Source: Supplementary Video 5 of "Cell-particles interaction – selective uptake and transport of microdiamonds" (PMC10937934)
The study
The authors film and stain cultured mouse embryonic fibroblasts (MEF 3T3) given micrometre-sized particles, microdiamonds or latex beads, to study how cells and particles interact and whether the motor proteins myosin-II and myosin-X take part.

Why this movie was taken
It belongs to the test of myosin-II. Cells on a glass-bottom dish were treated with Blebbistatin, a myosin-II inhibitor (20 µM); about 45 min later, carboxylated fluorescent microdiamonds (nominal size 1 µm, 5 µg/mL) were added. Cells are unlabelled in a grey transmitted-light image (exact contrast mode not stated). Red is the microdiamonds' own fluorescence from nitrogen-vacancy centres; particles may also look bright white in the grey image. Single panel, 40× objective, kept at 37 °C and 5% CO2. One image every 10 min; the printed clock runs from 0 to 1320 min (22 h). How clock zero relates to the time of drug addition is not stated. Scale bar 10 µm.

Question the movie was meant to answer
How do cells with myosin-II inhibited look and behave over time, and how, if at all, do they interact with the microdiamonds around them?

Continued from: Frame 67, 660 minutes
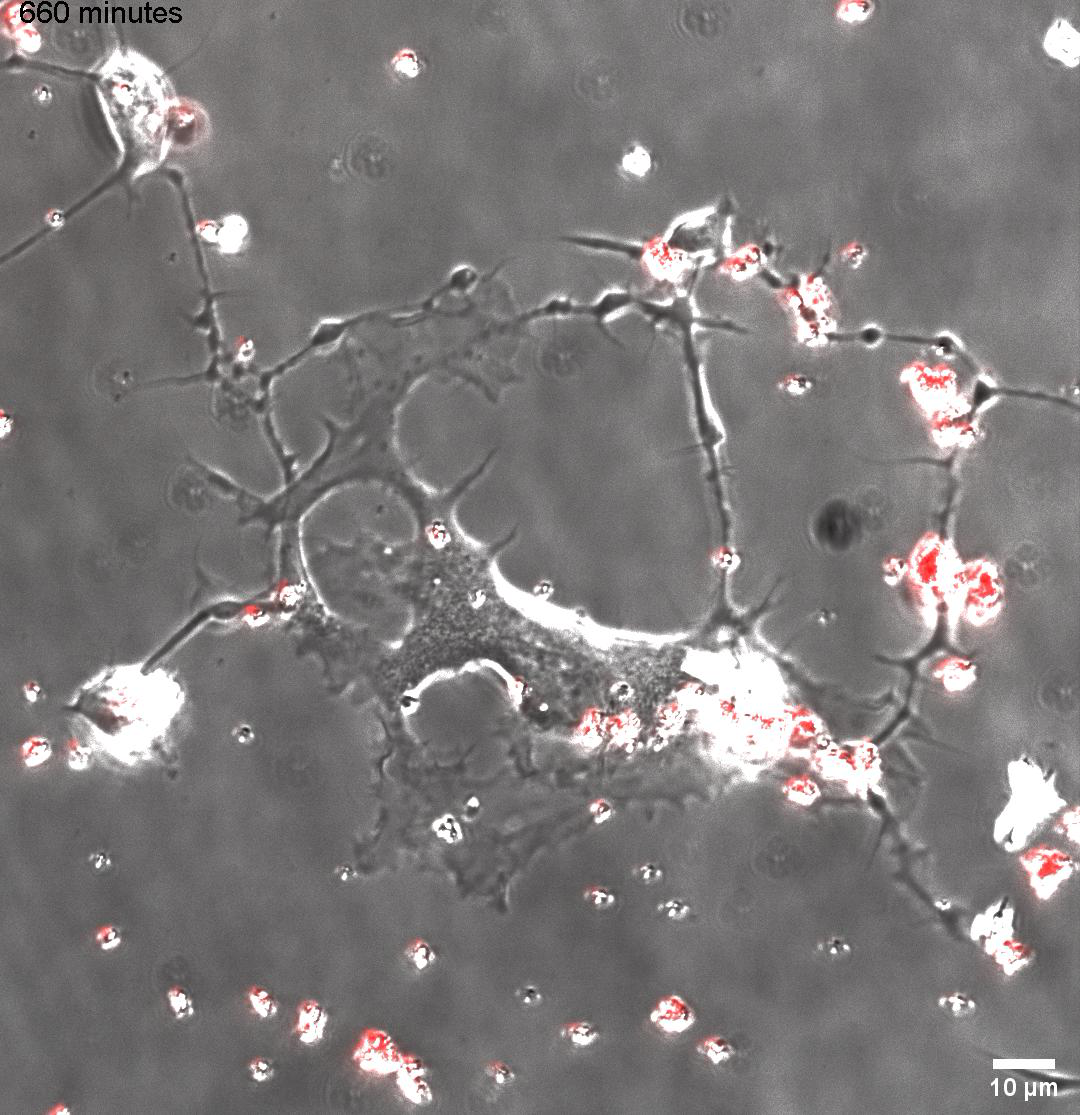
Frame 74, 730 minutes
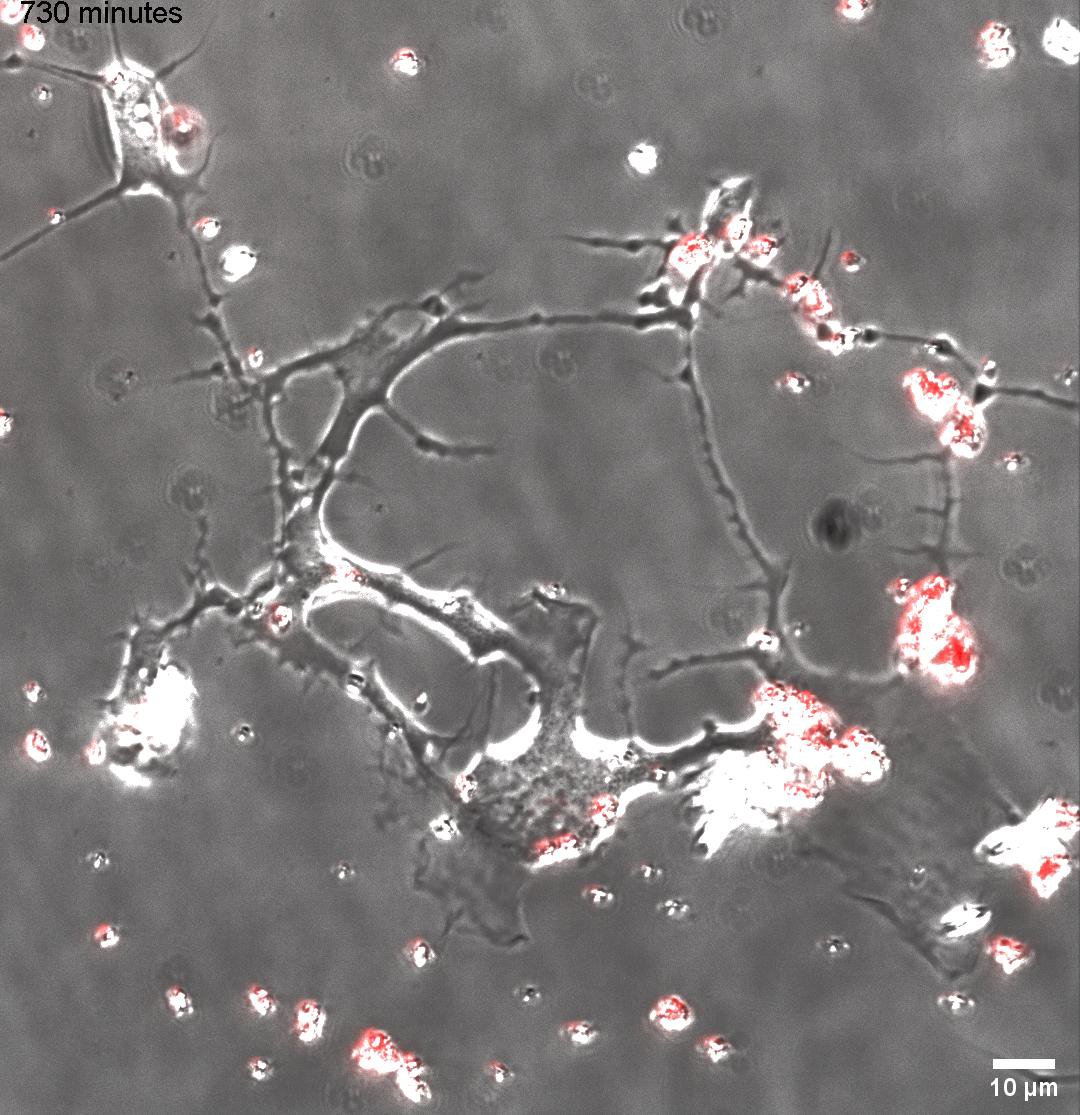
The central fibroblast is dividing itself between a compact cell body and distant sheets, with local actin assembly persisting far from the nucleus. A faint lamella spread from the arm's base within about 20 minutes, filled the space between its processes and reached roughly 35-40 µm beyond the basal cluster. Its upper part later withdrew to threads and a curved edge.

The opening toward the overlapped end grew from about 17 to more than 40 µm. Its thick, smooth rims squeezed the elongated body into a narrow cord as nucleus and granular cytoplasm shifted roughly 20 µm into the lower lobe. Rim tension, residual or passive, could drive this. Protrusion still answers it: between 720 and 730 minutes, the cord suddenly sent out a lamella more than 15 µm long.

Microdiamonds beside the nucleus travelled with it, whereas one clump moved about 15 µm the opposite way with cytoplasm retreating along the cord. Clumps on the arm merged as the sheet reached them. Both patterns strengthen local carriage over one shared destination.

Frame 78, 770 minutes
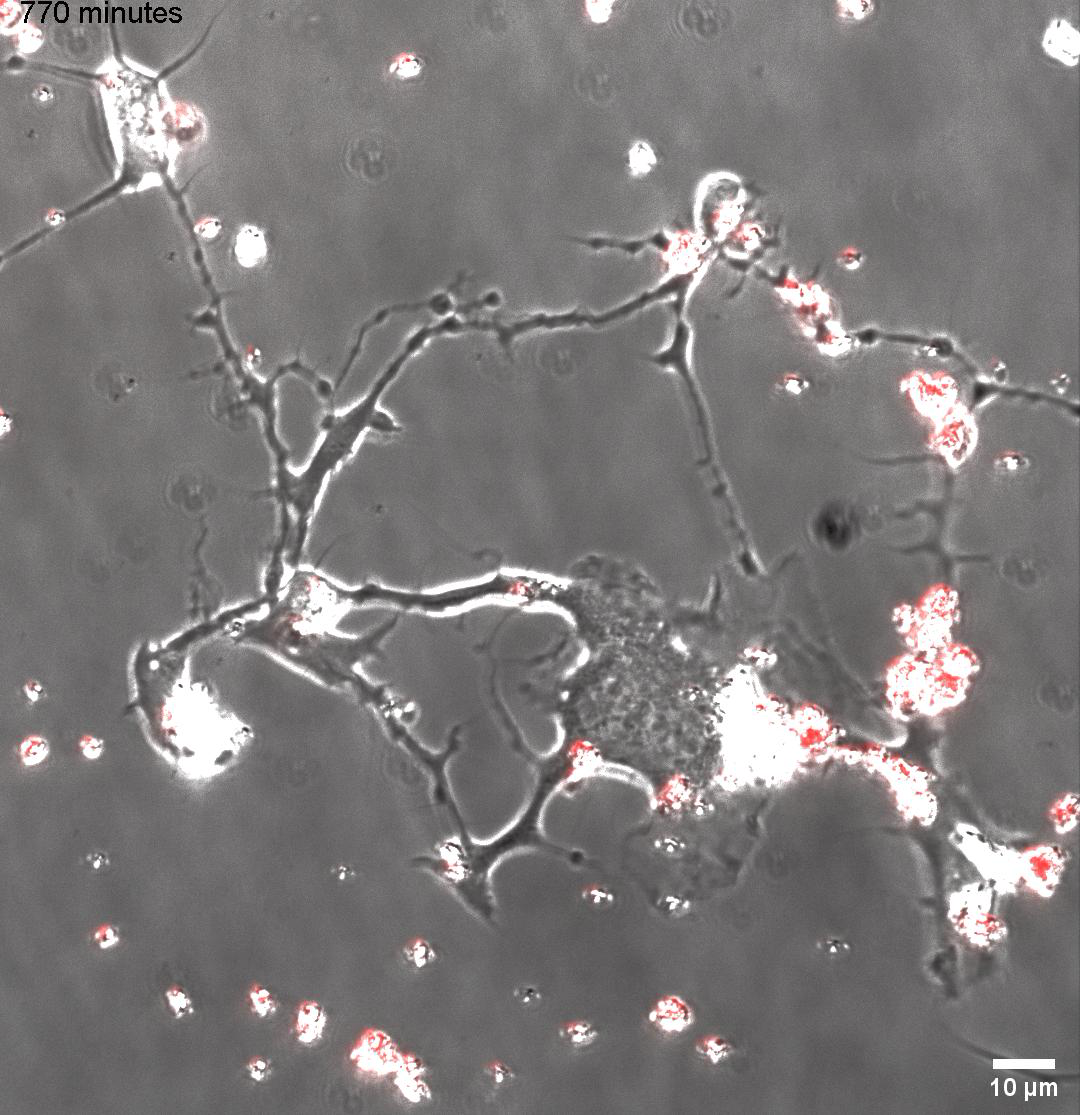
The central fibroblast is spreading its compact body toward the microdiamond-laden arm, so the squeezing into a cord was reversible. The lamella sent out from the cord grew and joined new sheet around the nucleus by 760 minutes. Granular cytoplasm then shifted about 20 µm, mostly between 750 and 760, and lost much of its bright border, suggesting flattening. The lower lobe collapsed into a concave-sided process, while fresh lamella covered particles nearer the arm.

That body now abuts the jagged object. Part of the basal cluster was drawn out about 9 µm the other way, as the distant sheet collapsed into a strand and pulled jagged material and microdiamonds together. Opposite deformations thus stretch one cargo, again favouring local carriage.

One clump apparently travelled about 27 µm along the cord toward the nucleus at a steady 0.7 µm/min. Cytoplasm drawn bodyward could carry it; microtubule motors, if it is internalised, remain possible.

The neighbour's web collapsed into beaded threads.

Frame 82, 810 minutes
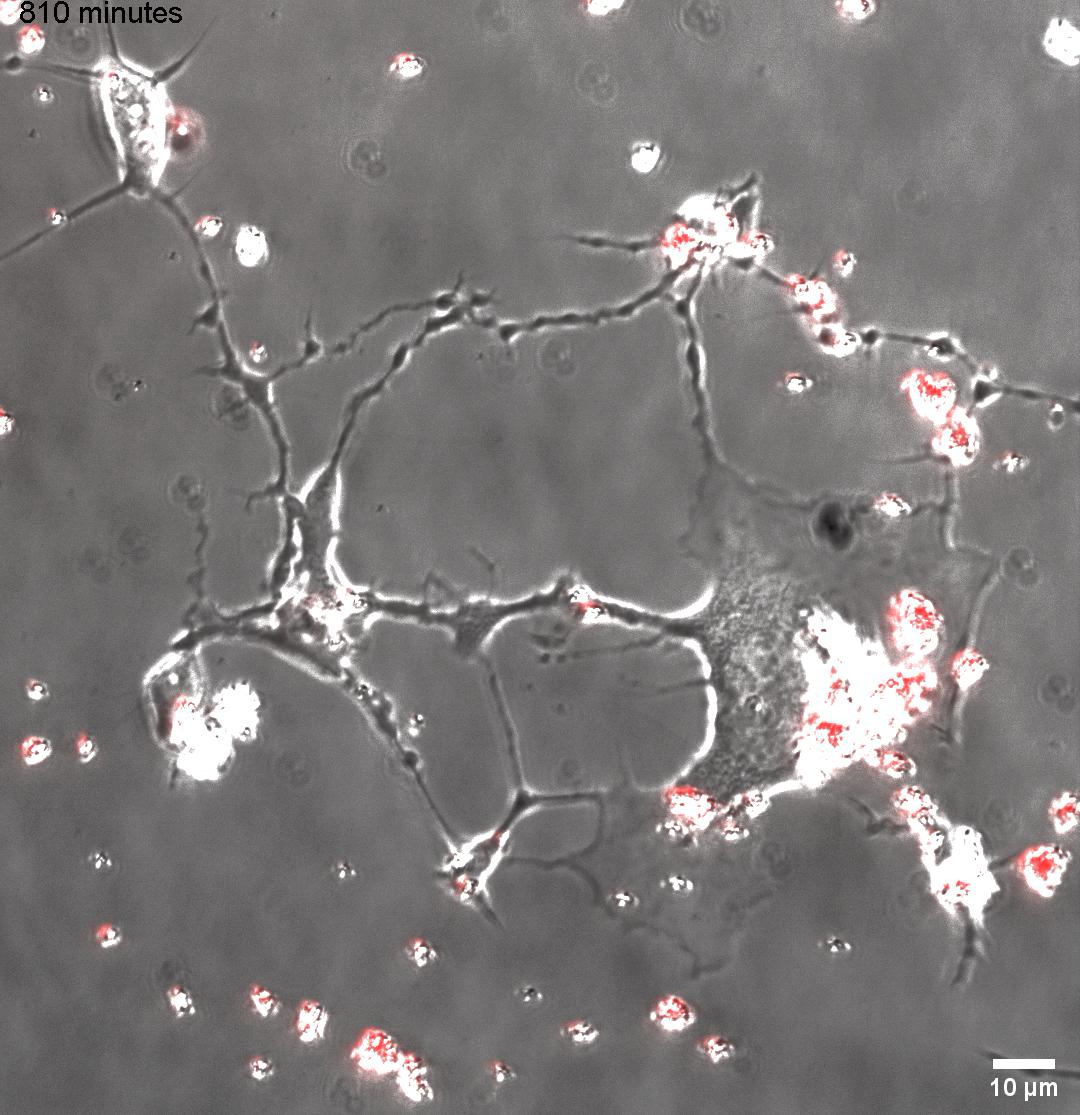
The central fibroblast is crawling onto its microdiamond-laden arm, taking cargo with it and leaving a stretched rear. Lamella advanced roughly 15-20 µm past the nucleus, joined a thread hanging from the arm and spread around the basal cluster. Granular cytoplasm followed by about 18 µm. Behind it, two bays merged into one smooth, bright-rimmed arc that retreated some 5-7 µm every 10 minutes, while the link to the lower process thinned to a thread. Protrusion in front and residual or passive tension behind could together produce this polarised advance with myosin-II inhibited.

The large jagged object moved with the body and met the basal cluster by 810 minutes, as part of that cluster drew bodyward. Other clumps were swept into a row along the lower margin, where newly covered particles shifted about 3-4 µm inward.

The clump on the cord slowed and nearly stalled while the body continued, so its earlier steady run was not simply continuous carriage with the nucleus; the cord probably stretches between them.

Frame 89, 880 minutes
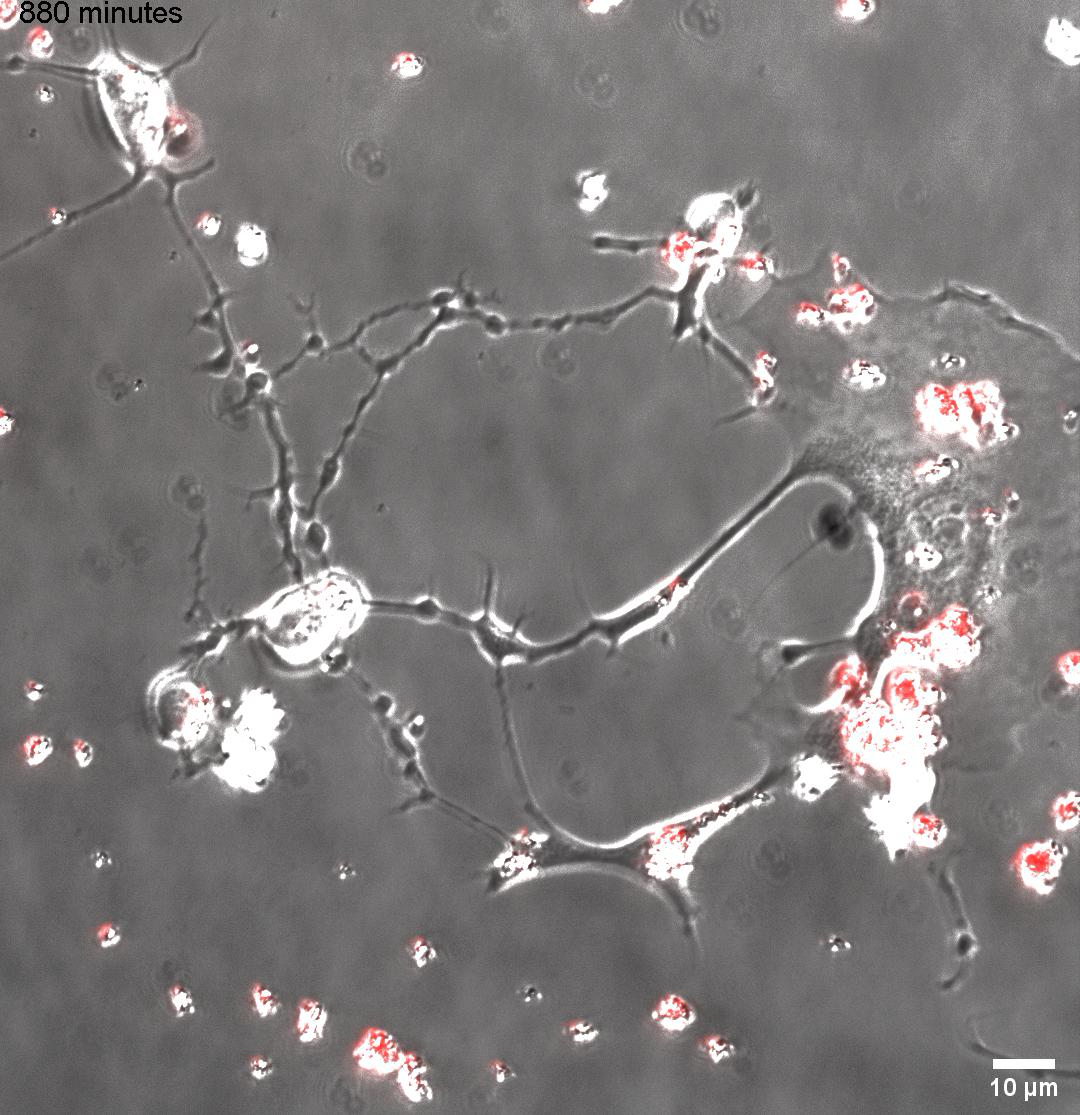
The central fibroblast is crawling onward and overtaking its own cargo, still with a spreading front and a smooth, stretched rear. Its nucleus travelled roughly 35-40 µm, while new lamella filled the gaps between the threads ahead and passed over clumps strung along them. The rear arc followed, drawing the cord into a straight tether about 40 µm long. Actin-driven spreading probably supplies the advance, with residual or passive tension bringing up the rear.

The main cargo mass moved only about 8 µm, so it passed from ahead of the nucleus to behind it. Around 840 minutes the large jagged object apparently came off that mass and drifted away, which would argue that it was surface-bound rather than engulfed. A second jagged object was drawn in from the lower arm. The lower lamella collapsed into a thick-edged process, packing recently covered microdiamonds together.

Behind the cell, thin processes are changing from even cords to strings of round swellings, most clearly from about 830-860 minutes. At the overlapped end, cytoplasm rounded into a bright, compact body between them. Both fit weakly adherent, poorly supported cytoplasm yielding to membrane and surface tension, though early degeneration could look the same.

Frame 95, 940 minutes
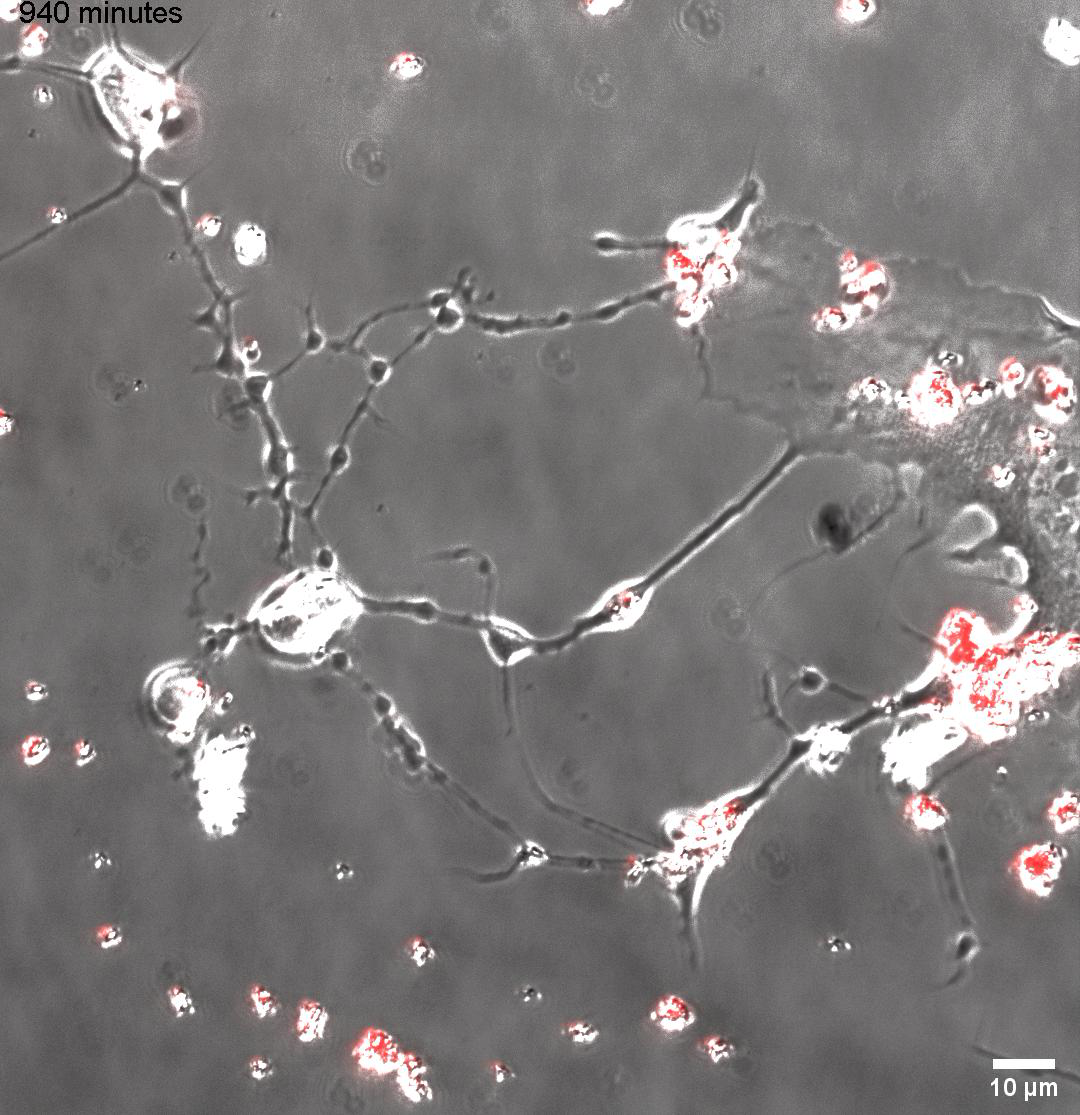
The central fibroblast is still crawling away under blebbistatin, but its rear now lets go in patches. The nucleus advanced about 20 µm, to the edge of the field, and after about 910 minutes the smooth rear arc broke into rounded bays separated by fibres. The corner holding the tether barely moved. Discrete adhesions probably pin the rim while tension, residual or passive, pulls the gaps between them inward. Protrusion is not confined to the front: thin lamella spread backward from that corner toward the particle cluster on the upper process.

The main cargo mass, overtaken earlier, now followed by about 17 µm, stretching its link to the lower arm into a narrow strand. Other cargo went elsewhere. A microdiamond clump near the nucleus split as one part moved on with the body, and the clump on the tether slid back about 9 µm within a swelling of cytoplasm. On the lower arm, collapsing lamella packed particles together. This again favours local mechanical carriage over one common destination.

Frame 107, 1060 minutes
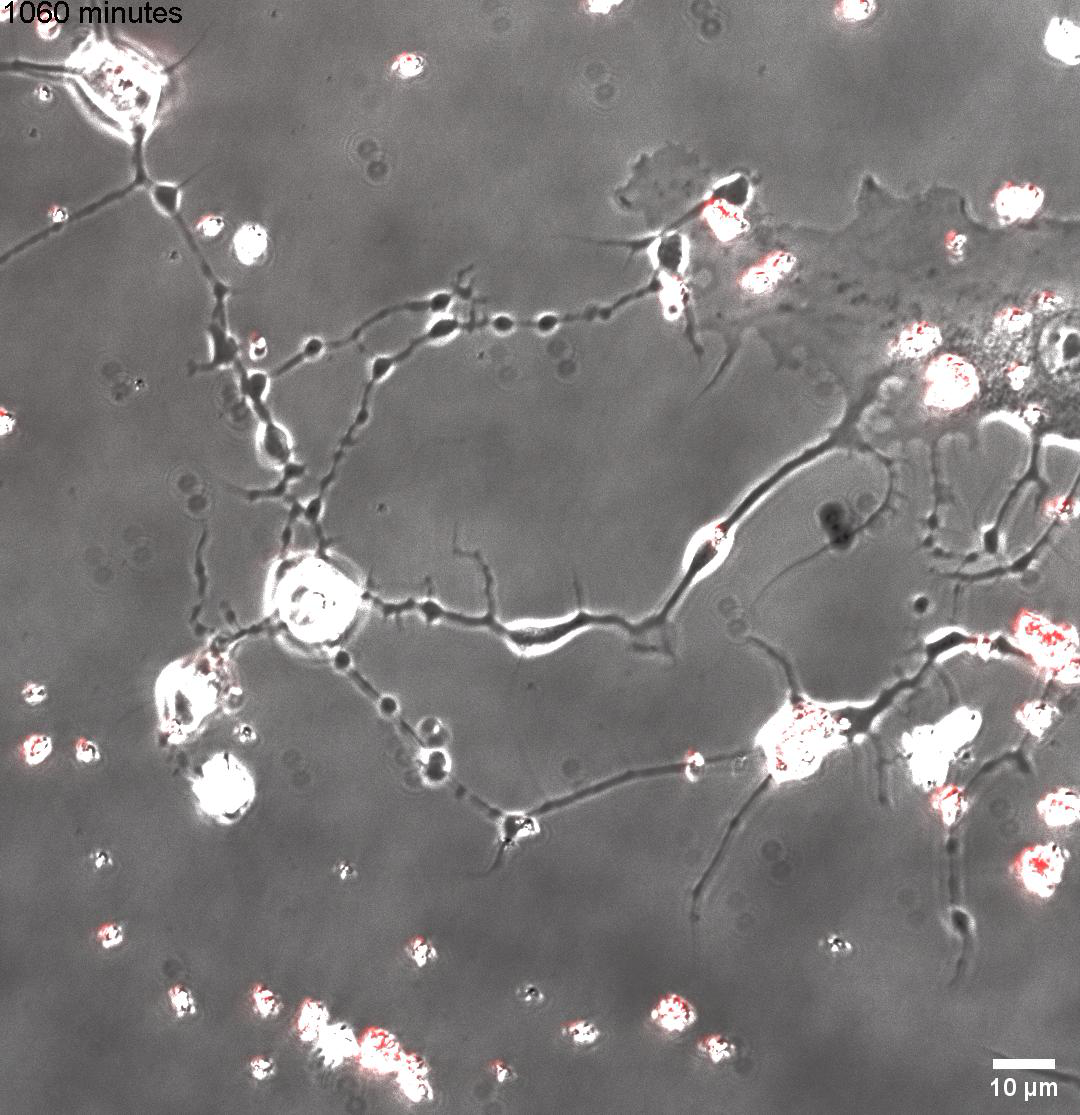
The central fibroblast is still migrating but has probably turned: a nucleus-like profile now lies about 20-25 µm farther toward the upper lamella, whose margin advanced roughly 15 µm. Its rear peeled away opposite, as the rounded bays lengthened between fibres whose far ends stayed put. This supports pinning by discrete adhesions. From about 1000 minutes those anchored ends swelled and sprouted side branches that joined into a beaded strand, so protrusion persists even in stranded remnants.

The lower arm drew in by about 22 µm, rounding into a compact, particle-packed body as the strand behind it stretched. Elastic recoil or residual tension could do this. The main cargo mass moved on, leaving the large jagged object nearly still, so their contact was weak.

One microdiamond clump travelled about 30 µm steadily with the upper lamella's advance, while the tether's swelling reversed its earlier slide, moving 16 µm bodyward. Both fit local carriage. At the overlapped end, cytoplasm rounded further, consistent with failing adhesion.

